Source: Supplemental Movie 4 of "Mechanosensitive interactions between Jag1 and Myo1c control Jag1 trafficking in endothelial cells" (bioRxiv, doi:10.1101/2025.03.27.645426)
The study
The authors ask how fluid shear stress affects the location and protein partners of Jagged1 (Jag1), a Notch ligand at the cell surface, in human umbilical vein endothelial cells (HUVECs). They use live imaging, proximity labelling, and knockdown or inhibition of a candidate partner.

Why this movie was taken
It is one of two static (no-flow) recordings, for comparison with three recordings under shear. HUVECs carry lentiviral Jag1-eGFP; the single grey channel shows eGFP fluorescence, brighter where there is more signal. Cells were grown on collagen IV in a channel slide and filmed by widefield microscopy with a 40x air objective, one image every 4 min with a 2 s exposure. The 151 frames and the printed clock, 00:00 to 10:00, fit hours:minutes, so about 10 h. Bright outlier (hot) pixels were filtered out. Single panel; scale bar 20 µm according to the supplement. The static condition comes from the caption number; no condition label is visible in the first and last frames.

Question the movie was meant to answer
How is Jag1-eGFP distributed in endothelial cells without flow, and does its distribution change over time?

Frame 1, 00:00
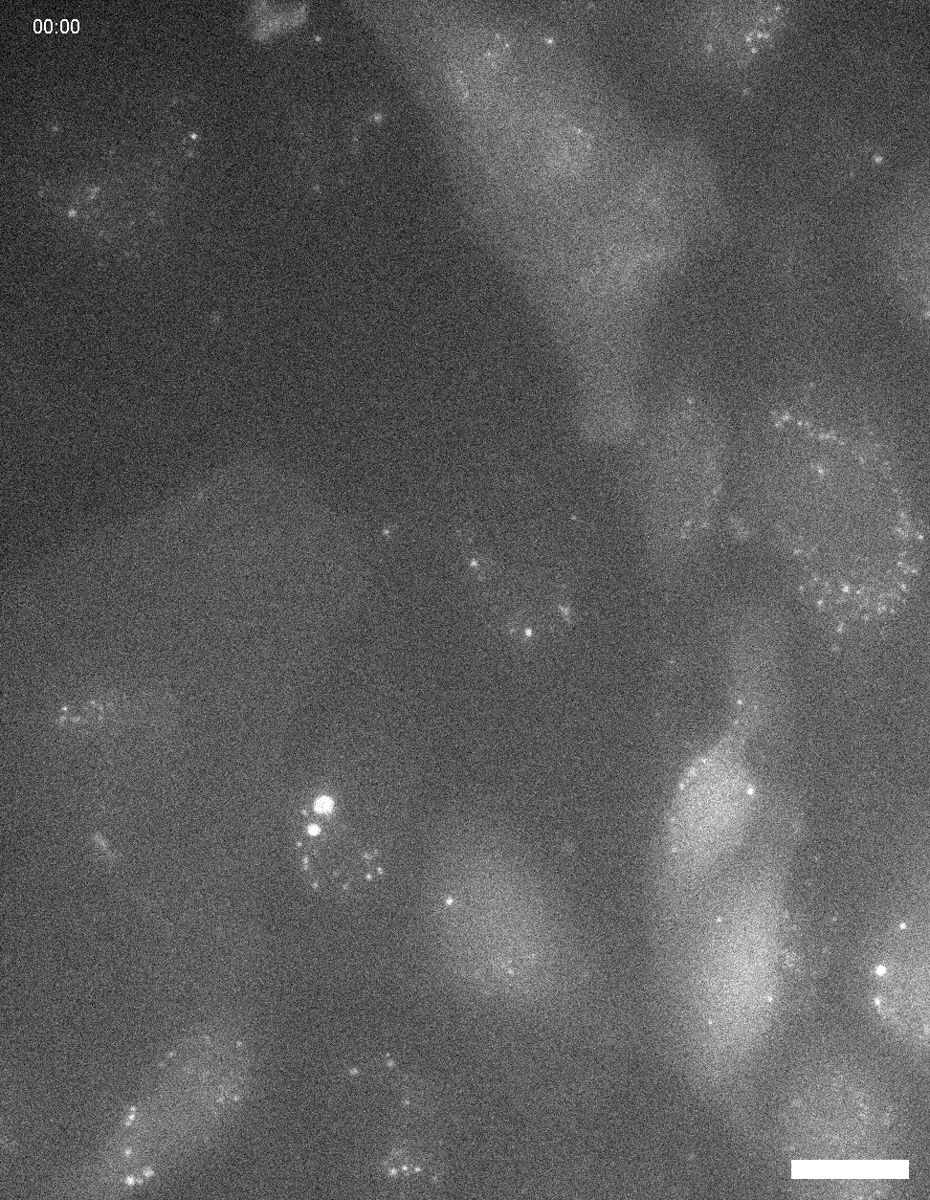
These are cultured human endothelial cells carrying Jag1-eGFP, a tagged transmembrane ligand that a cell presents to Notch receptors on its neighbours. From other work, Jag1 is made in the ER, passes through the Golgi to the plasma membrane, and is taken back by endocytosis; when it binds Notch, the pull of ligand internalisation helps activate the receptor. Recycling or lysosomal degradation then sets how much ligand remains at the surface. The study asks whether shear stress shifts this balance, and this recording, listed as static, shows what the ligand does without flow.

At the start, the cells hold most of their distinct Jag1-eGFP in small puncta, often clustered or arranged in arcs around a darker or smoothly glowing central region, probably the nucleus. That arrangement suggests endosomes, lysosomes or Golgi-derived carriers, although no organelle marker separates them. One cell has two much larger, very bright bodies, perhaps swollen lysosomes or protein aggregates. Diffuse signal varies strongly between neighbours, as expected from uneven lentiviral expression, but widefield blur and autofluorescence also contribute. No cell shows a continuous bright line at its junctions or Jag1 gathered at one end, so the ligand has no obvious polarity yet; a thin surface pool could be hidden in the haze.

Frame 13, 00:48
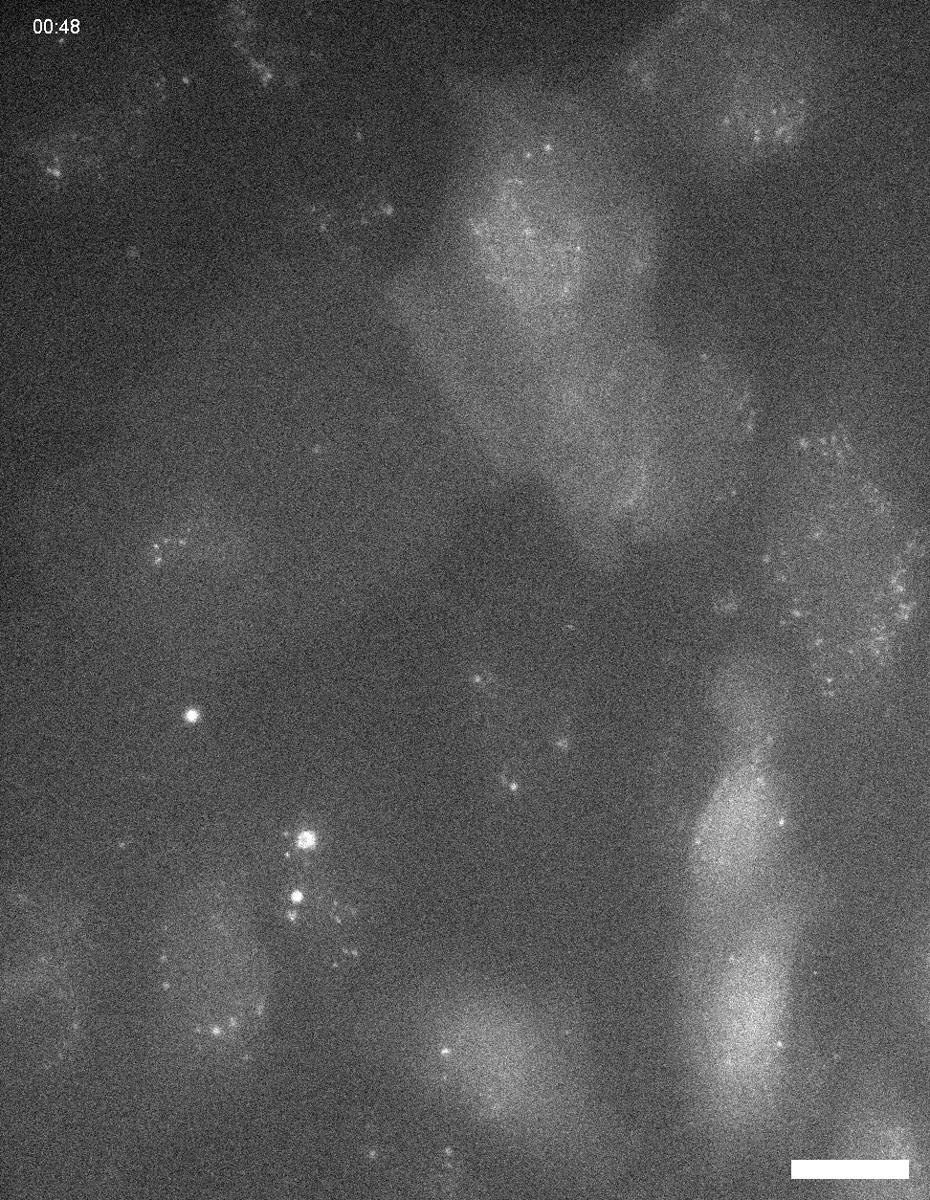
The endothelial cells are crawling past one another without flow and carrying their perinuclear Jag1 pools with them. Neighbours travel in different directions, so this is motility, not stage drift: the strongly expressing upper cell advances roughly 20 µm, while the large dim cell beside it and its puncta move the opposite way.

The upper cell briefly concentrates Jag1-eGFP at its narrow leading tip, near its neighbour, at about 00:08–00:16. By 00:24 that patch has dispersed, and the front broadens, later becoming ragged and overlapping the neighbour. A membrane ruffle folded on itself probably explains the patch, since stacked membrane would brighten without added ligand; local delivery or contact-induced clustering is also possible. Either way, the enrichment does not become lasting polarity.

Puncta become sharper over that cell's nuclear region, though a focus change could contribute. The two large bodies separate, so they are distinct. A third, similar body appears beside the lowest cell's puncta at 00:20, blurs as it passes over that cell at 00:24, and then moves rapidly outside any obvious perinuclear cluster; the blur suggests it lies above the cell layer, so it may be shed material.

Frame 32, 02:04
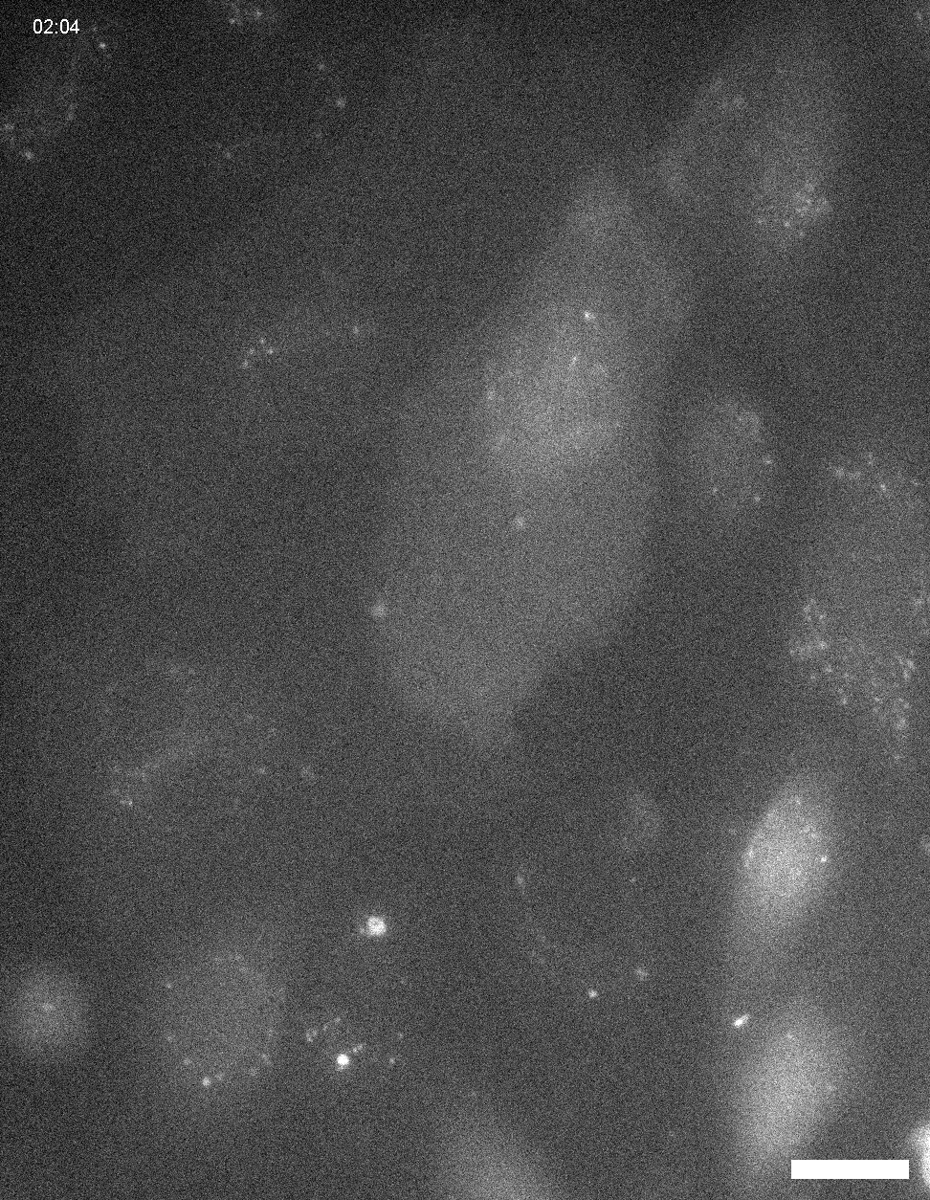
The endothelial cells keep migrating in opposing directions without flow, and most of their Jag1-eGFP puncta stay near the presumed nuclei. The strongly expressing cell and its perinuclear pool advance roughly 25 µm, while the large dim neighbour goes the other way by about 40 µm. The strong expressor extends a narrow protrusion by 01:12, then spreads its front sideways into a broad sheet and draws its rear to a taper. Its diffuse signal looks more even, perhaps because the cell flattened or its overlap with the neighbour ended.

A bright patch at its rear contact around 01:12 is gone by 01:28, so contact again yields no lasting Jag1 enrichment; stacked membrane or local clustering could explain it.

The third bright body covers about 75 µm in 16 min, more than half of it between 00:56 and 01:04, crosses the dim cell and is gone after 01:20, which favours loose extracellular material. The other two drift further apart, to about 25 µm: the smaller travels with a puncta cluster while the larger lags, so they may not share one cell, as I first assumed.

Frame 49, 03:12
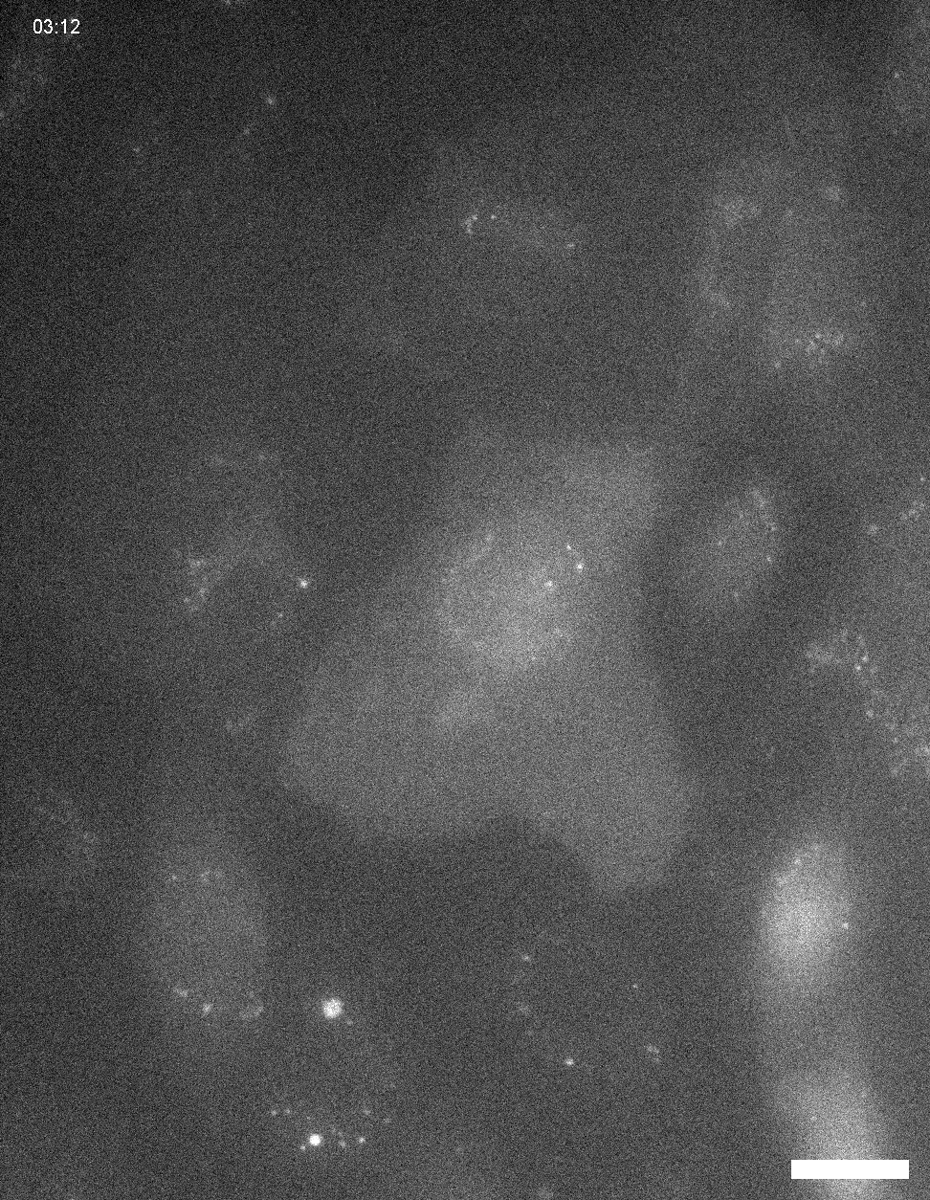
The endothelial cells keep moving in opposing streams without flow, and most of the distinct Jag1-eGFP puncta travel with the presumed nuclei. The strong expressor moves its perinuclear pool forward about 30 µm while its tapered rear retracts further than its front advances, so it becomes shorter and wider. Its front is a broad, ragged sheet by 02:40, then splits around a notch facing a dim neighbour. Locally stalled protrusion, as in contact inhibition, or competing lamellipodia could explain this. One lobe tip brightens at 02:56 but the patch fades by 03:00, so neither lobe gathers lasting Jag1.

From 02:24 a soft patch stays ahead of this cell's nucleus and moves with it, perhaps Golgi or recycling membrane in the front-facing position known from migrating cells. Several nuclear-edge puncta stand out more clearly, through cargo accumulation or focus.

The large dim cell moves its puncta about 40 µm the other way, fastest before 02:28.

The two large bodies now travel in parallel about 22 µm apart, so my argument against a shared cell weakens.

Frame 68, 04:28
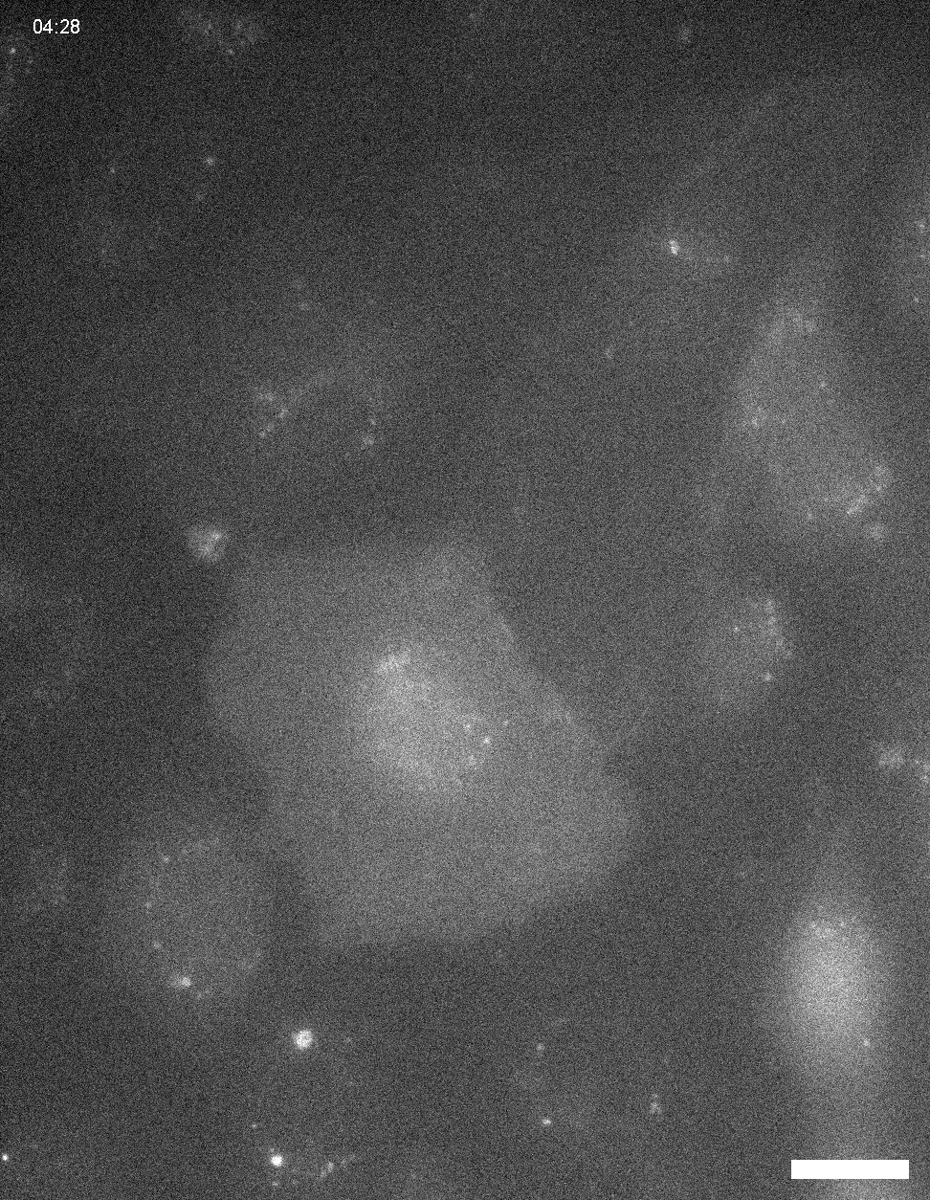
The strongly expressing cell resolves its split front: one lobe wins and the Jag1-eGFP pool follows it. Both lobes stretch into tapered horns across a concave edge by 03:36. One retracts by 03:52 while the other broadens, and the tapered rear is drawn in by about 04:04, leaving a compact, polygonal cell. Competing Rac-driven protrusions with tension along the concave edge could explain this. The perinuclear pool advances about 26 µm, but no Jag1 accumulates in either lobe.

The soft patch ahead of the nucleus stops being distinct around 04:16, while a cluster on another side, already visible at 03:36, is brighter by 04:28. The supposed Golgi is therefore not stably front-facing, or the patch was other membrane or a focus effect.

The large dim neighbour carries its puncta about 27 µm roughly sideways, and they end up more tightly grouped. A grainy body appears at 03:24 and drifts back along the strong expressor's margin; it is more likely debris or a cell fragment than junctional Jag1.

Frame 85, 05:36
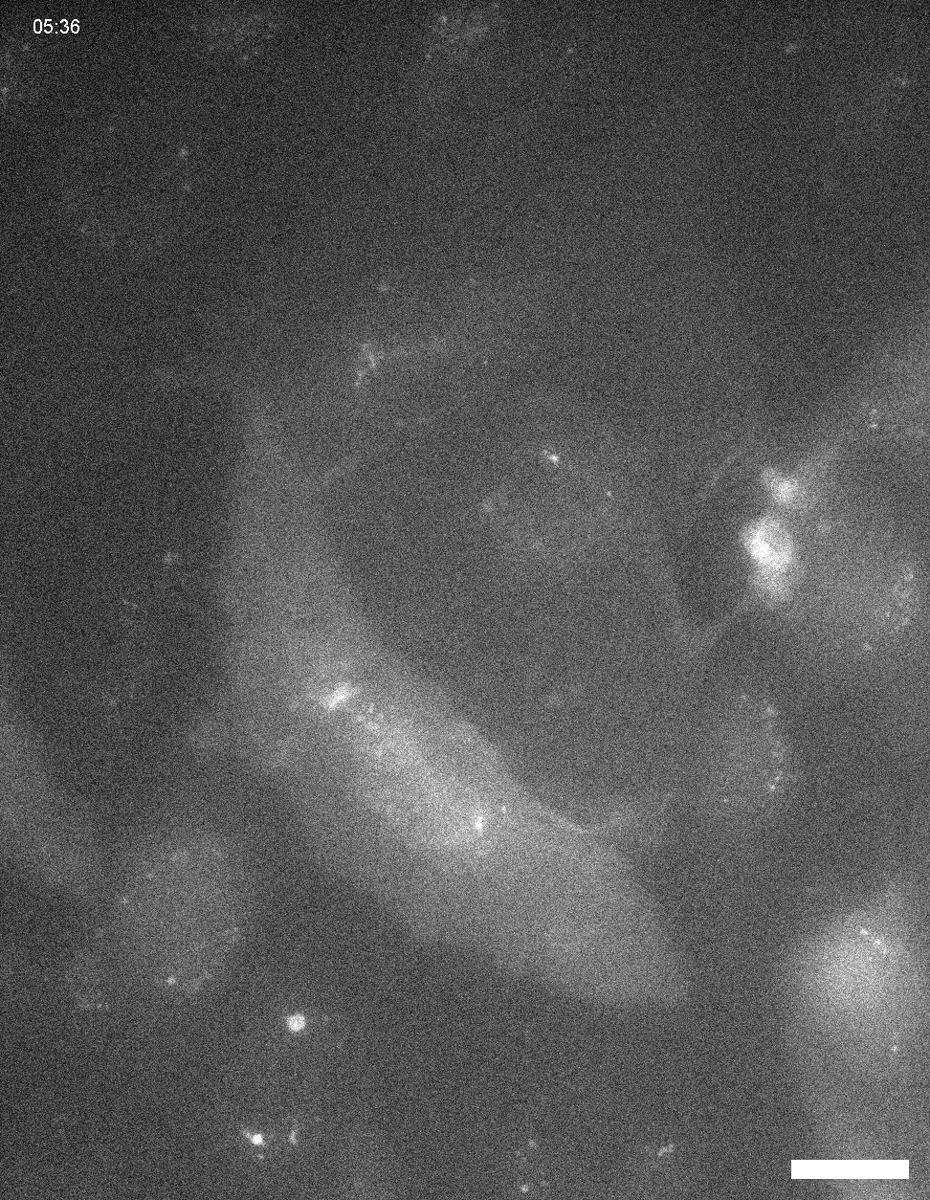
The strongly expressing cell stops travelling and stretches into a long crescent around the large dim neighbour, with no sustained Jag1-eGFP build-up at either tip. Its nuclear region moves under 10 µm, while the cell body lengthens from roughly 80 to 125 µm, mostly after 05:04, as opposed ends extend and its middle narrows. The neighbour's nuclear puncta approach its concave flank by about 40 µm, so contact inhibition there with protrusion continuing at both ends is a plausible cause. Elongation therefore needs no flow.

Jag1 puncta lie near opposite poles of the stretching nucleus, perhaps as endosomes or Golgi membrane are displaced along the cell axis. A thin bright line now runs from the concave edge toward a small cell, more likely a folded margin than junctional ligand so far.

A third cell collapses beyond the neighbour. Its margin brightens into a crescent at 05:28–05:32, and by 05:36 very bright lumps lie beside a dark gap crossed by fibre-like strands. The puncta of a cell overlapping it stay in place, so one thin cell probably contracted, perhaps while dying; the change is far too fast for new Jag1 synthesis to be likely.

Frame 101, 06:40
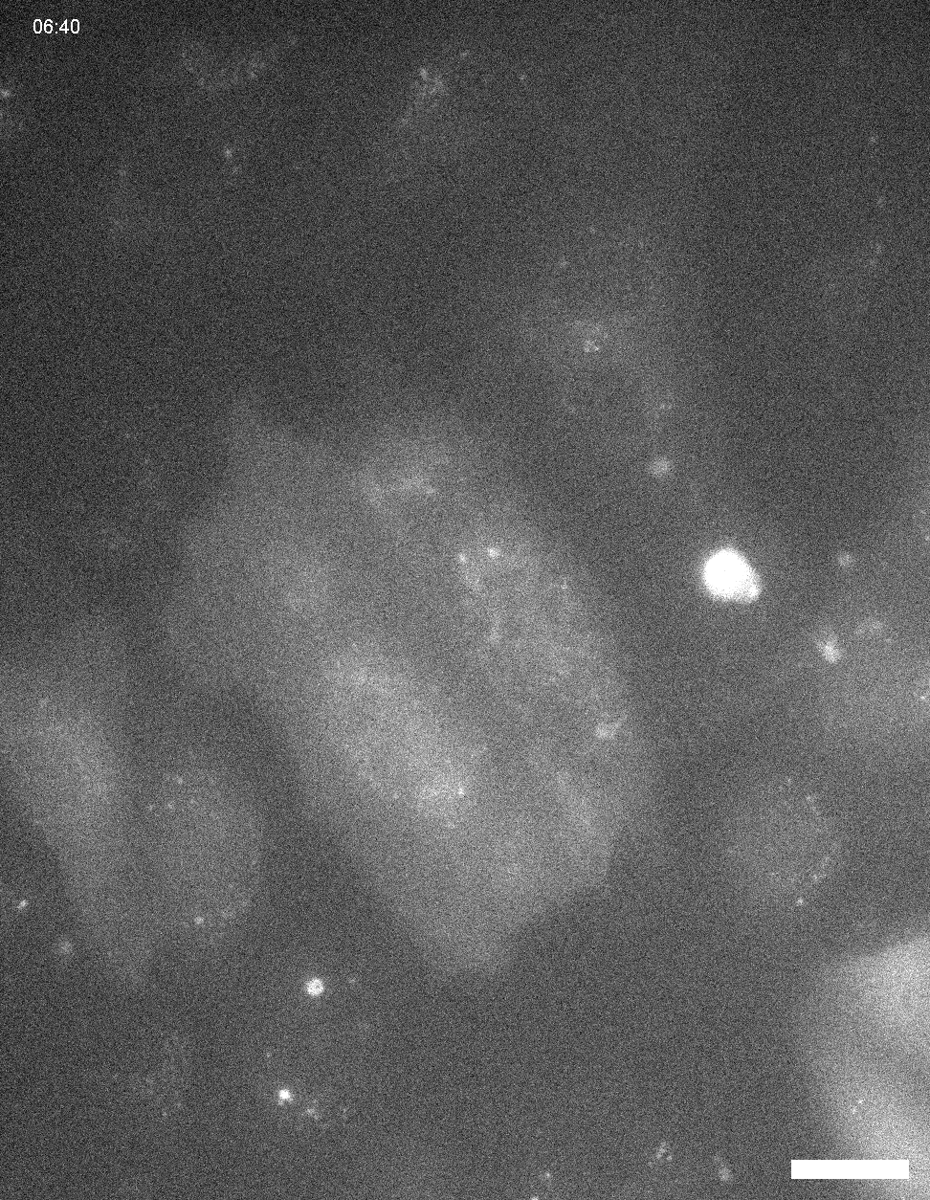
The strongly expressing cell reverses its elongation while the large dim neighbour contracts beside it, until the two share one compact outline. The crescent arm thins to a tail by 06:08, and by 06:20 only a thin bright strand remains, which breaks up by 06:40. A block about 90 µm long is left at 06:28; actomyosin contraction after the arm lost adhesion is plausible. The nuclear region moves less than 10 µm, so the long shape was transient, unlike lasting alignment. A compact bright patch near the arm's base at 06:24 is almost gone by 06:28, so the withdrawn arm leaves no lasting Jag1 pool.

From 06:28 the neighbour's upper margin draws in and opens a dark gap, a granule on it is pulled inward, and its nuclear region is brighter and mottled by 06:36. The strong expressor's facing flank shifts little, so the diffuse signal over the neighbour's puncta at 06:40 mostly reflects the neighbour shortening and thickening, with little need for a fast lamellipodium or fusion. No bright line marks their interface.

One polar Jag1 cluster fades by 05:48 and the thin line is gone by 05:56, so neither was stable localisation.

The bright masses condense by 05:48 into one rounded body, about 10 µm wide, with fragments beside it later, which favours a dying cell.

